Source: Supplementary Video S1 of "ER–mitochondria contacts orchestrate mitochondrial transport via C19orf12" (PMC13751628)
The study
The authors examine C19orf12, a protein mutated in a form of hereditary spastic paraplegia and in a neurodegeneration with brain iron accumulation. They ask where the protein sits in cells and what it does, using knockout mice, neurons and cultured human cells.

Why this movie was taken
Earlier work with overexpressed protein left its location disputed, so single molecules of the endogenous protein were followed in live cells. The cells are U2OS with a Halo tag knocked into C19orf12, labelled with a fluorescent Halo ligand. Yellow is Sec61β, a marker of the endoplasmic reticulum (ER), expressed transiently. Red lines drawn on the image appear to be the trajectories of single C19orf12 molecules. One panel, TIRF illumination. The methods give cycles of one 100-ms ER exposure, one 100-ms exposure in a second channel, then 250 consecutive 10-ms single-molecule exposures; the ER image may therefore update rarely. How movie frames map to this cycle is not stated. No clock or scale bar is visible.

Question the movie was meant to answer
Where are single C19orf12 molecules relative to the ER, and how, if at all, do they move?

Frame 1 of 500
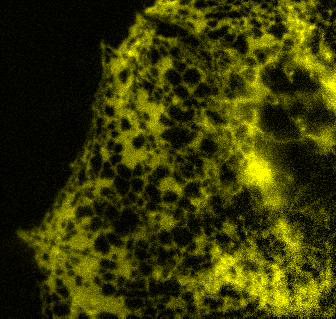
The ER of this U2OS cell is spread through its flat margin as one continuous membrane system, in which tubules join at junctions and widen into sheet-like or tightly woven patches. Sec61β, a small translocon subunit anchored in the ER membrane by its tail, reports that network here. It extends almost to the cell edge and into a pointed corner of the margin, and it encloses many rounded gaps. These gaps hold cytosol or ER-free organelles such as mitochondria, endosomes or lipid droplets, but nothing labelled here tells which. Toward the cell interior, the brighter ER is probably thicker or more densely stacked, while the large dark areas may be bulky organelles or ER lying above the shallow TIRF field.

C19orf12 has hydrophobic segments, and overexpression work placed it variously at ER, mitochondria and lipid droplets. The Halo knock-in reports the protein at its native level, so its motion can be informative: a molecule free in ER membrane should wander along tubules and across sheets, whereas one bound to a small organelle or a contact site should stay confined or travel with that structure.

At this moment the ER looks intact and well spread, and no C19orf12 trajectory is drawn yet, so the protein's location remains open.

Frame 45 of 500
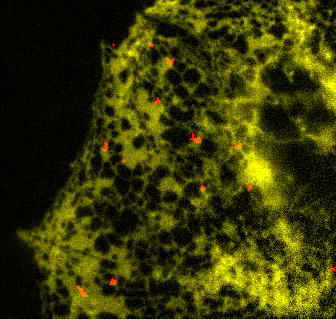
Single C19orf12 molecules now come into view, about a dozen scattered from the thin margin toward the cell interior, and most stay local. Their tracks build up step by step into short, tangled or bent paths, usually no longer than one ER gap is wide, without long directed runs. Most lie on Sec61β-positive membrane or at its edge. One molecule first moves along the rim of a large ER-free gap, and its track then extends onto the thin ER strand beside it; another begins outside clear ER signal near the pointed cell edge.

This favours C19orf12 at or near ER, with slow or confined movement, perhaps held at a contact site or small organelle. But the ER is dense here, so overlap alone proves little, and short paths may partly reflect brief observation. Some tracks shorten again, so either only recent positions are drawn or tracks have been replaced. The ER pattern is unchanged, probably one held image, so ER remodelling cannot be judged.

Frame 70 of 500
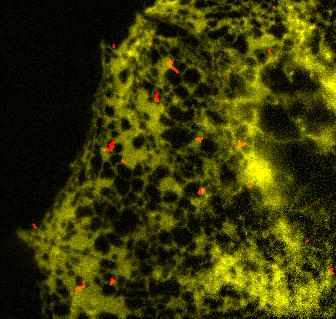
Single C19orf12 molecules mostly stay where they were, each jittering within a patch about the size of one ER gap. Near the centre of the field, one molecule loses the older arm of its track yet keeps being located on the same ER strand beside a gap. This favours tracks that show only recent positions, so shortening need not mean the molecule was lost.

Confinement is not absolute. Near the thin margin, one molecule wanders around a small ER-free gap in a bent path. Another, local for most of the interval, makes a short, straight excursion over the edge of a gap, then goes little further. These moves could be diffusion along ER membrane, brief release from a tether, or motion on a small organelle touching the ER; a tracking mislink could also explain the straight step.

Most tracks still lie on or beside Sec61β. A new one at the pointed corner joins the earlier exception just outside detectable ER, so ER association looks common but unproven.

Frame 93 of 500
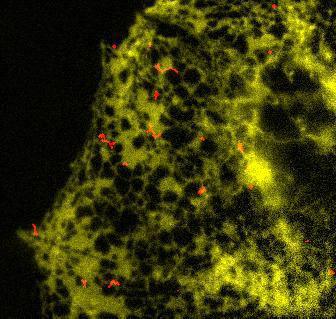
C19orf12 molecules now show two modes of motion: most remain confined, while a few shift to a neighbouring spot and slow there. The molecule that made the straight excursion has not stopped; its track now runs back along the upper rim of the ER-free gap and past its starting side, ending in a small tangle. Near the thin margin, another leaves its patch by a thin, bent path and begins jittering in a second patch. This stop-and-go pattern could reflect diffusion in ER membrane interrupted by transient binding, or a small carrier moving along the ER; neither can be excluded.

A newly tracked molecule follows a bent path on ER between two gaps. Beside two other gaps, tracks stay unbroken and very small, one of them shrinking almost to a point before it spreads slightly again in place. Those molecules barely move, as expected if they are held at a site. The track near the pointed corner lengthens toward detectable ER, so that exception may lie on faint ER.

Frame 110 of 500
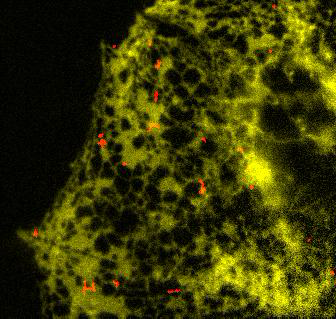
C19orf12 molecules that had shifted sites now mostly settle, which strengthens the stop-and-go picture. The molecule that crossed the gap rim loses its long arm but keeps being located in one compact patch on the starting side. Near the thin margin, the displaced molecule drops the older, inner part of its path and stays nearer the cell edge. A second cluster grows just inside it, and both add new positions at the same time with a break between them, so this is probably a second molecule. The fact that old arms fade first also supports tracks that show only recent positions, here about the last 30 frames.

Other molecules move along ER borders. Near the field's centre, one extends its path in a curve along a gap's rim; close to the lower margin, another runs along an ER sheet, turns sideways and reaches a neighbouring spot. Short-lived binding within ER membrane, perhaps at contacts with whatever fills the gaps, would explain this, but tethered organelle motion would too.

A newly tracked molecule makes a short, nearly straight path where Sec61β is weak, so not every molecule clearly lies on ER. At the pointed corner, the track contracts to its ER-facing end.

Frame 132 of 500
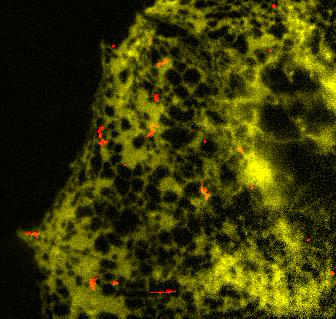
C19orf12 molecules keep alternating between local jitter and short moves, and two of them now travel along nearly straight paths. In the pointed tip of the lower margin, one molecule stays in a small patch at first, then its track runs outward along the Sec61β-labelled spike. A narrow ER extension would channel diffusion in just this way, so this molecule now looks better explained by ER membrane than the earlier exception suggested.

Near the lower edge, the molecule in weak Sec61β stretches its path farther sideways, beyond the width of a typical gap, while its older end recedes. It may be following a faint tubule or riding a small carrier along the cytoskeleton; a mislinked step is also possible.

Elsewhere, tracks bend along ER strands and gap borders, and the molecule at the thin margin spreads farther along the cell edge. The branched track on the lower ER sheet shrinks to a compact patch, consistent with renewed confinement. The ER image is unchanged.

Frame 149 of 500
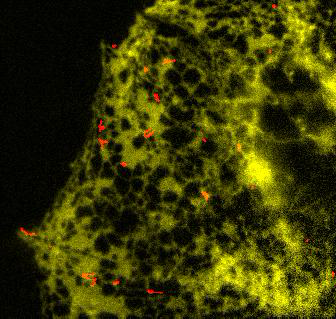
C19orf12 molecules continue to alternate between short moves and local dwelling, and two of the straighter runs now end in pauses. In the pointed corner, one molecule reaches the outer tip of the Sec61β-labelled spike and stays there while its inner path fades, as expected if a narrow ER extension guides it to a dead end. The molecule in weak Sec61β ends its run in a compact cluster as the older end recedes, so any carrier it rides has also slowed.

On the lower ER sheet, a molecule leaves its patch sideways along a gap border and doubles back. Such a reversal fits diffusion along membrane better than steady motor transport. Another traces a small loop on ER beside a gap, perhaps circling a contact or an unresolved organelle.

At the thin margin, the two clusters are now clearly apart and both still change shape, which confirms two molecules exploring neighbouring spots. Newly tracked molecules stay compact, and the ER image is unchanged.

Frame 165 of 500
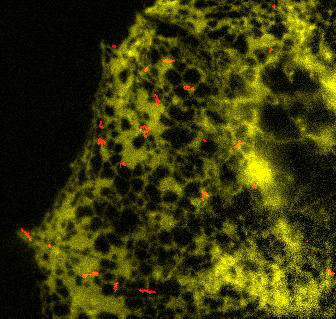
C19orf12 molecules keep exploring short stretches of membrane, and two that seemed to have stopped move again. In the pointed corner, the molecule at the spike's outer tip now leaves a path leading back toward the cell body while its older inner arm fades. Turning around at a dead end fits diffusion within a narrow ER extension better than steady outward transport. The molecule in weak Sec61β also resumes, moving farther from its receding older end, so its compact cluster was a pause; a faint tubule or a small carrier remains possible.

The looped molecule opens its path and shifts along the ER sheet, so it was probably not circling a fixed contact, as I suggested. Near the lower margin, another turns along a gap's border. A newly tracked molecule appears beneath two rounded gaps, and its track lengthens along the ER strand there.

Many others remain compact, so mobility still differs between molecules, perhaps through transient binding. The ER image is unchanged.

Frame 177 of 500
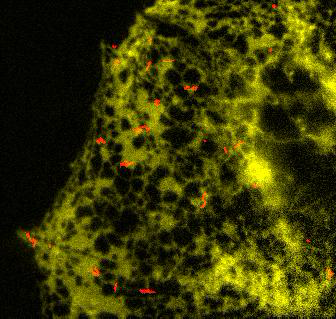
C19orf12 molecules still differ in mobility, and individual molecules again switch between roaming and dwelling. In the pointed corner, the molecule that turned back at the spike's tip keeps heading toward the cell body: its track gains a bent inner end while the outer end fades. This return strengthens the case for diffusion along a narrow ER extension, although a carrier that reverses direction is not excluded.

The formerly looped molecule spreads sideways along the ER sheet above a gap, and others lengthen their paths along nearby gap borders. Meanwhile, a molecule on a central ER patch and another on the lower sheet shrink to compact patches, as expected if diffusing protein is transiently held. The molecule in weak Sec61β stays within one short stretch, so its resumed run has stalled again.

At the thin margin, one of the two clusters fades away while the other persists, supporting two separate molecules; bleaching, blinking or loss from the TIRF field could explain the disappearance. A few new tracks begin, mostly on or beside ER. The ER image is unchanged.

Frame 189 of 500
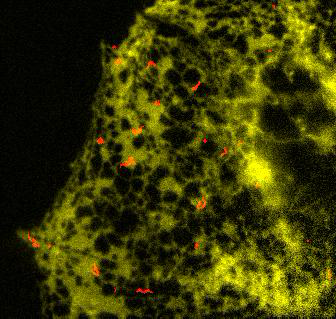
C19orf12 molecules continue to roam briefly and then dwell, and one now gives clearer evidence of moving along ER membrane. The molecule beneath the two rounded gaps first extends its track in an upward curve around the lower rim of one gap. Its older arm then fades, leaving it on the narrow strand between that gap and the next. A path that bends with the Sec61β-labelled rim is expected for a protein diffusing in ER membrane, although sliding on the surface of an unlabelled organelle filling the gap could look the same.

The formerly looped molecule does not turn back: it creeps on along the ER sheet toward the cell edge while its older, inner arm recedes, and its track tightens at the gap's upper border. Another leaves a gap edge in the opposite direction, onto the sheet. Such opposite moves argue against bulk membrane flow.

In the pointed corner, the molecule creeps slightly farther inward. The one in weak Sec61β barely shifts, so it remains stalled. A few tracks fade or vanish and one begins near the lower centre; the ER image is unchanged.

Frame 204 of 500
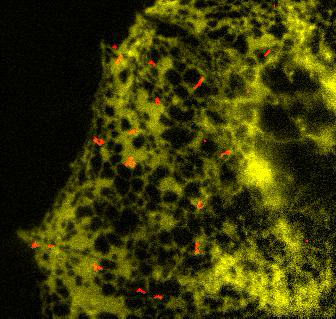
C19orf12 molecules mostly settle into small patches in this interval, while one keeps following an ER strand. The molecule on the narrow Sec61β-labelled bridge between two rounded gaps lengthens its track along that bridge, staying nearly straight. Diffusion confined to a thin ER strand would produce this without a motor, although sliding along an organelle filling either gap remains possible.

On the ER sheet, the molecule that left a gap edge loses its trailing arm and now dwells in a compact patch, and the formerly looped one contracts further. In the pointed corner, the outer arm fades and the returning molecule pauses at the base of the spike. These stops fit transient binding or locally slow diffusion.

At the thin margin, by contrast, a molecule spreads toward the cell edge. In weak Sec61β, the stalled molecule's track shortens while a separate one starts nearby, so that region holds at least two molecules, perhaps on faint ER. The ER image is unchanged.

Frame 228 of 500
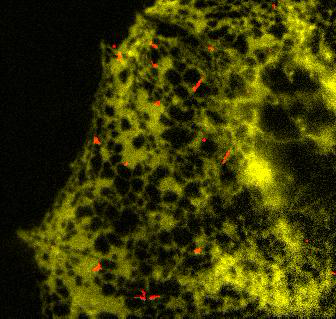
C19orf12 molecules mostly contract or drop out over this interval, while a few keep moving along ER borders. On the bridge between two rounded gaps, one molecule's track first shortens, then lengthens again along the same line. Staying on one narrow Sec61β-labelled strand this long fits diffusion confined by ER shape, or sliding along an organelle beside it. Near the cell interior, another changes from a compact patch to a straight, oblique path beside a gap, so its dwelling was temporary.

In weak Sec61β, one molecule turns a sharp corner, crosses to a parallel line, and turns again toward the cell edge. Faint Sec61β strands form parallel rungs joined by a cross strand here, so diffusion through ER junctions explains the path better than a single cytoskeletal track. It comes close to its neighbour, but their tracks stay separate.

The broad tangle on the ER sheet flattens and shrinks toward a gap's border. At the pointed corner, the returning molecule's track disappears, probably through bleaching, blinking or departure from the TIRF field, while the inner one only shrinks almost to a point. The small dot at a gap's edge also shrinks and spreads again in place without a break, as expected for a tightly held molecule. The ER image is unchanged.

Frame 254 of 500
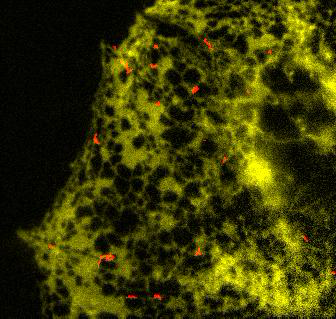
C19orf12 molecules again follow the borders of ER-free gaps, and one now turns a corner around such a border. Above the lower ER sheet, a molecule leaves its compact patch, runs up one side of a gap, then bends along the narrow Sec61β-labelled strand over its top, slowing there in a small tangle as its older arm fades. Diffusion along curved ER membrane explains this well, although movement on an organelle filling the gap could trace the same rim.

The long-lived molecule on the bridge between two rounded gaps contracts to a compact patch, so it is now dwelling. Near the thin margin's upper corner, another shifts inward to a gap's edge.

In weak Sec61β, the side arm fades and the molecule moves away from its neighbour along nearly the same line, where a faint Sec61β strand lies, so both may be in one thin tubule. At the base of the spike, the inner molecule's track spreads again from near a point, without having left. A track at the ER sheet's border vanishes, while the gap-edge dot shrinks almost to a point but persists. The ER image is unchanged.

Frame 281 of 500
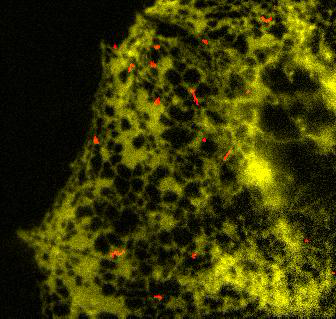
C19orf12 molecules still switch between dwelling and moving, and the long-lived bridge molecule, which had been dwelling beneath the rounded gaps, now escapes. It first jitters within a small patch, then runs away from those gaps along the thin ER between smaller ones, while its old patch thins out. Transient binding followed by diffusion along a narrow strand would give this delay and then an almost straight path; release of a small tethered organelle could too.

On the lower ER sheet, the molecule that rounded a gap drops its older arm and shifts off the rim onto adjoining ER. Leaving the rim favours ER membrane over sliding on whatever fills that gap. Toward the interior, a molecule beside another gap abruptly stretches into a short oblique line, possibly one fast step or a mislink.

By contrast, the dot at a gap's edge spreads slightly but stays fixed, as expected for a tightly held molecule. One weak-Sec61β track vanishes, the spike-base track shrinks to a point, and a new track lengthens on interior ER near the upper margin. The ER image is unchanged.

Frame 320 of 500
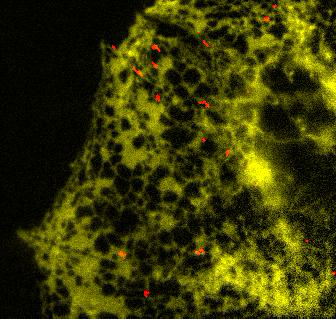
C19orf12 molecules keep moving in short stretches that bend with the ER, then slow down. The molecule that escaped from beneath the rounded gaps does not continue straight: it turns sideways toward the cell interior, its older arm fades, and it jitters along the ER between neighbouring gaps. A sharp turn followed by slowing fits diffusion through an ER junction better than steady motor transport, although a small organelle tethered to the ER could take the same route.

In weak Sec61β, one molecule runs sideways, curves from the lower faint strand toward the upper one and then contracts to a compact patch, another move ending in dwelling. Near the upper margin, a molecule leaves a gap's edge along a short oblique path, while another begins to spread down a second gap's rim. On the lower ER sheet, by contrast, a molecule settles.

The interior molecule that stretched abruptly stays close by, so it made no lasting escape. The dot at a gap's edge shrinks almost to a point and spreads again in place, its track unbroken, so it remains held. The thin-margin track disappears; the ER image is unchanged.

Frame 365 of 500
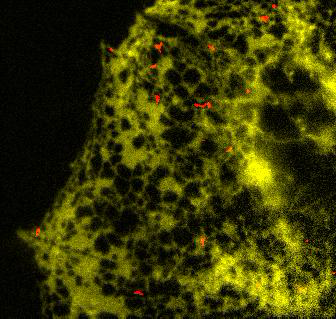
C19orf12 molecules go on alternating between dwelling and short moves, and several again follow the ER's geometry. At the top of one elongated gap, a molecule shifts from the upper end onto the inner rim and then bunches there. Below the rounded gaps, the molecule that had turned toward the interior dwells for most of the interval, then suddenly extends sideways along the border of neighbouring gaps. A pause followed by a quick excursion fits transient binding released into membrane diffusion, though a loosely tethered organelle could do the same.

The interior molecule stretches again into nearly the same oblique line, then contracts. Such repetition makes an isolated mislink less likely and favours movement on a narrow strand.

Near the lower ER, another molecule climbs between two gaps and slows. In weak Sec61β, one runs toward the cell edge, then contracts. A new track appears at the spike's base; the lower-sheet molecule and one near the upper margin disappear. The gap-edge dot shrinks almost to a point but remains, so that molecule barely moves. The ER image is unchanged.

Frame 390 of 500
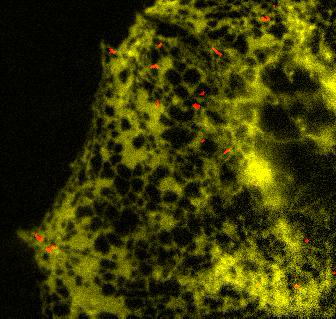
C19orf12 molecules again relocate by short steps and then dwell. Below the rounded gaps, the molecule that had extended sideways does not return: its interior-facing arm fades gradually while the opposite end becomes a compact patch. Release from one site, a short diffusive move along ER and renewed binding would explain this, although a tethered organelle could do the same.

At the base of the spike, a molecule first bends inward along Sec61β-positive membrane, then its outer arm fades; a second track appears just inside it and grows. Near the upper margin, a compact patch becomes a straight, oblique path. The interior molecule stretches along its usual line and contracts once more, strengthening the case for confinement to a narrow strand.

A newly tracked molecule spreads beside a central gap, partly over the gap itself, so its ER association is unclear. The long-held dot at another gap's edge also spreads slightly without leaving its place. The weak-Sec61β track and the one between the lower gaps vanish, probably by bleaching, blinking or leaving the TIRF field. The ER image is unchanged.

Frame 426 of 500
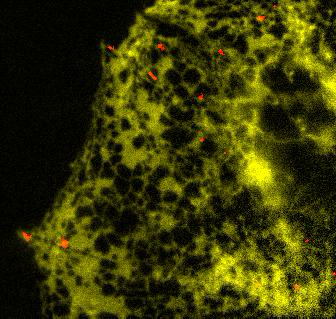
C19orf12 molecules in the pointed corner now move in opposite directions along the same small stretch of ER. The outer molecule, which had earlier bent inward, reverses: its track lengthens outward along the Sec61β-labelled spike, then its inner arm fades, leaving it near the tip. Meanwhile its neighbour extends inward onto the adjoining ER sheet and contracts to a compact patch. Opposed, reversible moves fit diffusion in continuous ER membrane, with slowing at the narrow tip and probably transient binding on the sheet. They argue against bulk membrane flow, though separate small carriers could also diverge.

Near the upper margin, a compact molecule runs down along a small gap's border, then loses its older arm. The straight, oblique path nearby shrinks to its inner end. Below the rounded gaps, one molecule vanishes while the other briefly stretches toward that site and then dwells; a mix-up of identities is possible there. The interior molecule dwindles to a dot without leaving its usual line. The ER image is unchanged.

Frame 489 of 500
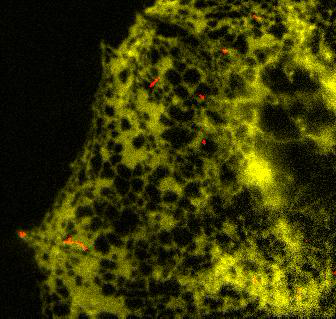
C19orf12 molecules in this late interval mostly dwell, but one leaves its site and crosses an ER sheet. Inside the pointed corner, this molecule keeps to a compact patch, spreads slightly, then rapidly leaves a long, bent path toward a rounded gap, all on Sec61β-positive membrane. A long wait before a quick run fits release from transient binding into membrane diffusion, although a loosely tethered carrier or a mislinked neighbour could also give this path. Its partner extends outward to the tip of the spike and stays there, again as if held at a dead end.

Beside the two round gaps near the thin margin, another molecule hooks at the end of its straight path, bunches, then stretches out at a steep angle to its old line. Such a turn suggests a junction between narrow ER strands rather than one fixed track. Two central molecules barely move, so strong confinement persists alongside mobility.

Several tracks disappear near the upper margin and interior, probably through bleaching or blinking. The ER image is unchanged.

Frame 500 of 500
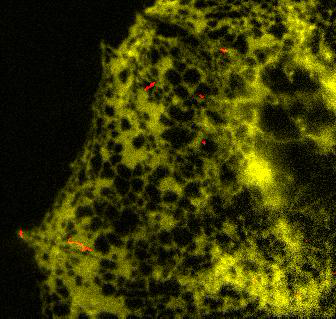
C19orf12 molecules end the movie still divided between moving and held. Inside the pointed corner, the molecule that left its patch adds only a short step toward the rounded gap and slows near its border, while its old patch thins out. It therefore shows no return to the first site, as expected for release, brief diffusion across the ER sheet and slowing elsewhere. Its partner only shifts within the spike's tip. Near the thin margin, another molecule extends toward the cell edge along its new oblique line, then its inner end fades, which fits a narrow ER strand. Two central molecules stay confined, and one track near the upper margin disappears, probably through bleaching or blinking.

Across the movie, native C19orf12 is drawn on or right beside Sec61β-positive membrane about two-thirds of the time, but the network is so dense that chance placement would give nearly as much. The better evidence is that several paths bend with the ER. This favours ER-associated diffusion with transient binding. With the ER image unchanged and other organelles unlabelled, contact sites or small tethered organelles remain possible.

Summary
The ER of this U2OS cell margin is a continuous Sec61β-labelled network of tubules and sheets enclosing many ER-free gaps. Native C19orf12 appears as sparse single molecules, none drawn at frame 1, about a dozen by frame 45, and roughly 36 trajectories overall. Each drawn track shows about the last 30 frames. Most molecules jitter in patches about one gap wide or smaller. Others make short moves, often along a strand or gap border, then slow. Examples are the run along the pointed spike (frames 132–149) and its return (165–177), the stretch along a bridge between gaps (204–228), the turn around a gap (254), and the late run across an ER sheet (489–500). Diffusion in ER membrane, interrupted by transient binding, would explain this, though small tethered organelles could too. No shared direction or sustained long-range transport appears. Every completed trajectory lasts more than 150 frames and none starts after frame 371, so only long trajectories seem to be displayed. The fall in number near the end therefore partly reflects selection, besides probable bleaching, and the mix of held and moving molecules may not represent the whole population. The ER is one unchanging image throughout, so ER movement cannot be judged. Real time per frame is not stated.

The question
The movie answers this partly. C19orf12 is drawn on or immediately beside Sec61β-positive ER for about two-thirds of tracked positions, but randomly displaced tracks score almost as high (62–65%), so overlap alone is weak evidence. The best evidence is motion that follows ER shape: frames 132–177 in the spike, 189–228 on the bridge, 204–254 around corners of a faint strand lattice, 254–281 around and off a gap rim, and 426–500 in the spike and adjoining sheet. Molecules alternate between confinement and short moves that can reverse. The paper's companion movie shows the same field and trajectories over labelled mitochondria. There, about 31% of positions lie at or next to a mitochondrion, again close to the 28–31% for displaced tracks. Some molecules stay with mitochondria and others never meet one. Neither movie separates ER membrane from contact sites or small unlabelled organelles. This movie shows no diffusion coefficients or binding times.

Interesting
First, some molecules stay held for hundreds of frames. One beside a central gap is drawn without interruption from frame 4 to 500; its track shrinks almost to a point and spreads again in place. The companion movie shows no mitochondrion right there. Another (10–406) shuttles within an elongated ER gap that does hold a mitochondrion. Tethering to different partners is possible; I am sure of the confinement but not its cause. For comparison, the ER tether VAPB typically leaves ER–mitochondria contacts within about half a second (PMC10830423). Labelling lipid droplets and endosomes, with control ER-protein tracks, would test this.

Second, molecules reach the spike's tip, dwell, and in one case turn back (132–177, 426–500). A narrow dead end may simply trap diffusing protein, or the tip may hold a plasma-membrane contact. I am fairly sure of the dwelling. Tracking Sec61β itself there, beside a contact-site marker, would distinguish them.

Third, molecules in weak Sec61β (frames 93–388) follow straight lines and then turn sharp corners. Faint parallel Sec61β strands and a cross strand underlie much of these paths, so thin ER tubules are the likelier guide. The first straight stretch has hardly any Sec61β beneath it and runs close to a mitochondrion in the companion movie, so a carrier or contact remains possible there. My confidence is moderate. Faster ER imaging with a microtubule label, and nocodazole, would test this.

